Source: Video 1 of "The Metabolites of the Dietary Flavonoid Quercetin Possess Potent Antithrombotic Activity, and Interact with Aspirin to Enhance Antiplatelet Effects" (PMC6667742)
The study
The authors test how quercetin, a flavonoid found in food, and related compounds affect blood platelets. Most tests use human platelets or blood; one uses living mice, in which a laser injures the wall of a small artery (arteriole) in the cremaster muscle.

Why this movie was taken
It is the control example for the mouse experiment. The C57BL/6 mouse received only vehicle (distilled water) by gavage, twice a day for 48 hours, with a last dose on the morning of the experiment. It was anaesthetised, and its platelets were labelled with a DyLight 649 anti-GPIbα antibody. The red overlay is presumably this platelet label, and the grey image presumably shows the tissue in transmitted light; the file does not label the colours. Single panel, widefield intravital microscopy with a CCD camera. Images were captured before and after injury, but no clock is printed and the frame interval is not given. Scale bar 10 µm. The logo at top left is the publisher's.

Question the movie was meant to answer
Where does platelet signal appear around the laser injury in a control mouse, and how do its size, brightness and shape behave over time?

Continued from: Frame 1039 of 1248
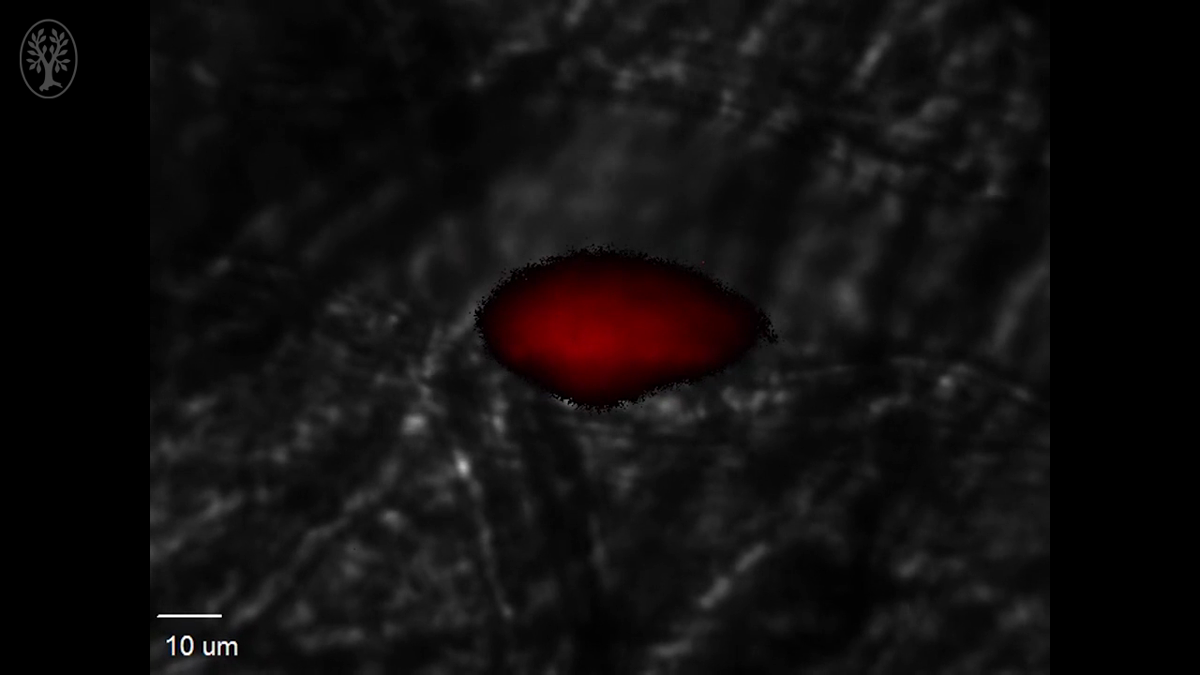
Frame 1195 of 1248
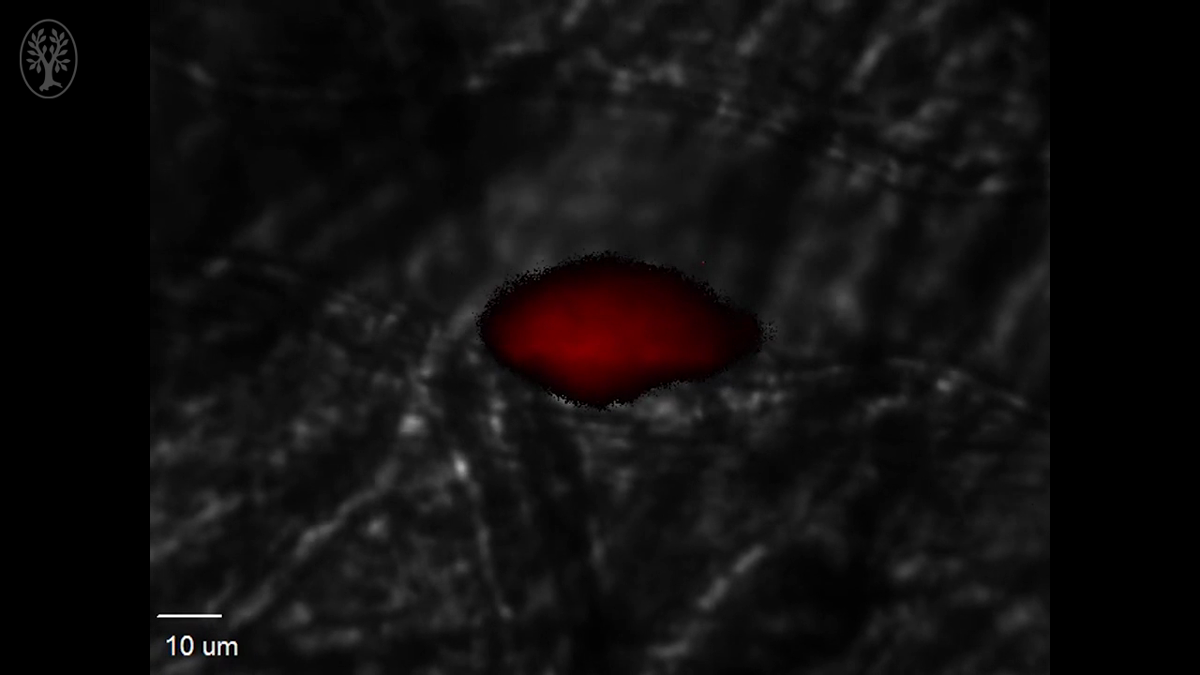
The thrombus has almost settled: its core holds over the injury, while flow still reshapes its thin downstream end. The tapered end keeps its point until frame 1091. By frame 1117 its lumen-facing shoulder has drawn in by about 2 µm, leaving a short blunt nub joined to the mound, which then persists with little change. This fits a few weakly linked outer platelets leaving or sliding into the nub, but no fragment is seen.

Most of the apparent advance and return of the end is tissue movement, because the surrounding connective tissue shifts about 1 µm downstream by frame 1091 and back by frame 1117. Relative to the tissue, the upstream edge is steady and the crest sinks by about 1 µm or less.

Anti-GPIbα signal near the wall changes little, so the remaining platelets probably stay firmly bonded to each other and to the wall. With no visible regrowth, recruitment probably no longer outpaces loss, although slow exchange of platelets would not show. Downstream of the thrombus the constricted lumen reopens by about 1-2 µm as its walls ease apart, so smooth-muscle tone there is probably falling; the upstream segment shows no clear relaxation.

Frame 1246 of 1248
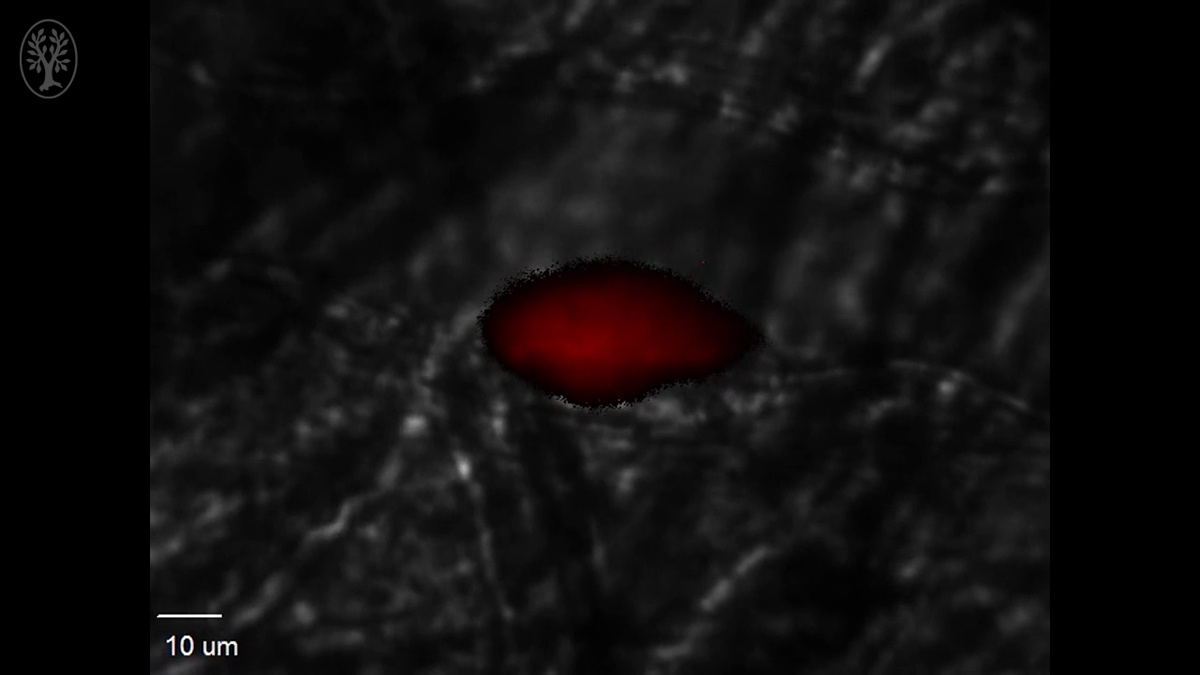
The thrombus has reached a near-steady state: its anchor over the injury holds, and flow reworks only the flimsy downstream tip. The blunt nub sharpens into a short point between about frames 1212 and 1221 and stays pointed, without reaching farther along the vessel. A few weakly linked outer platelets have probably slid or detached, though no fragment is seen. The crest and upstream edge shift by about 0.5 µm or less, no more than the surrounding tissue does, and anti-GPIbα signal stays strongest near the injured wall.

In this control mouse, platelets therefore gathered quickly at the injury, grew and shed in repeated swings until little lumen stayed uncovered in this view, then regressed to a smaller, persistent mound. The arteriole constricted on both sides of the injured stretch as the thrombus grew and has relaxed only slightly, on the downstream side. Recruitment probably waned while a better-bonded core survived, perhaps helped by fibrin. This label cannot show activation, fibrin or slow platelet exchange, so stability of shape does not prove that the thrombus is inactive.

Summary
The injured arteriole recruits flowing platelets into a wall-attached thrombus, constricts on both sides of the injury, and shears weakly held cells away. No anti-GPIbα mass is present at frames 1 or 52. The wall roughens between frames 124 and 127, probably from the laser, and platelets appear by 136-139. A mass spans half to nearly two-thirds of the lumen by 172, loses its downstream part by 208-226, sheds abruptly at 244-247, then regrows by 283. Meanwhile the walls upstream and downstream close in from about 45 to about 30 µm apart by 283, while the injured stretch holds its place. Growth with smaller losses takes the thrombus to its largest extent around frames 424-439. Its cap and downstream shoulder are lost by 448-472. It then regresses slowly, becoming nearly stable by about 883-1246.

In other laser-injury studies, thrombin drives a core, ADP and thromboxane recruit a looser shell, and non-occlusive thrombi grow quickly, shrink and then stabilise (PMC13004377). These signals probably act here, but neither activation nor fibrin is labelled, so the mechanism is inferred.

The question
The movie answers this clearly for the visible pattern in this mouse. Platelets gather on the injured wall, extend into the lumen and trail downstream, while the anchor stays put. The mass grows in swings (172, 226, 283), is over 70 µm long at 406, peaks near 424-439, and shrinks to about 50 µm at 571 and 45 µm at 1246. Brightness broadly rises with growth and fades later. The shape changes from strip to dome, tailed mass and finally low teardrop.

The timing, volume and platelet number are only partly answered: there is no clock, widefield blur enlarges the outline, and focus or bleaching may affect brightness. One control cannot show quercetin's effect.

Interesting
1. The arteriole constricts after injury. Both walls move in continuously from soon after the injury, mostly by frame 283, to about 29 µm apart by about 502. The tissue outside stays within about 1 µm, so a focus change is unlikely. The injured stretch and the wall facing it hardly move, and the downstream side later relaxes by about 4 µm. The narrowing is fairly certain, its cause is not: lost endothelial nitric oxide, thromboxane or serotonin could contract smooth muscle, and the laser may have disabled or the thrombus pinned the injured stretch. Plasma dye, smooth-muscle calcium imaging and receptor blockers would test this, and whether constriction alters flow and thrombus growth.

2. Flow-facing sides capture platelets strongly (298-313, 395-424), yet much of the new cap is lost by 448. Capture may outrun bond strengthening. The growth pattern is fairly certain, the cause is not. Two-colour sequential platelet labelling, P-selectin staining and P2Y12 blockade could test whether lost cells are recent and weakly activated.

3. The upstream margin also retreats late (502-727), which downstream stripping alone does not explain. Tissue movement does not explain it either: between 571 and 727 the tissue drifts about 1 µm the other way, so the true retreat is about 4 µm. Platelet loss, contraction or GPIbα shedding could contribute. Confidence is good for the retreat, low for its cause. A CD41 label, volumetric imaging, and myosin or ADAM17 inhibition could separate these.

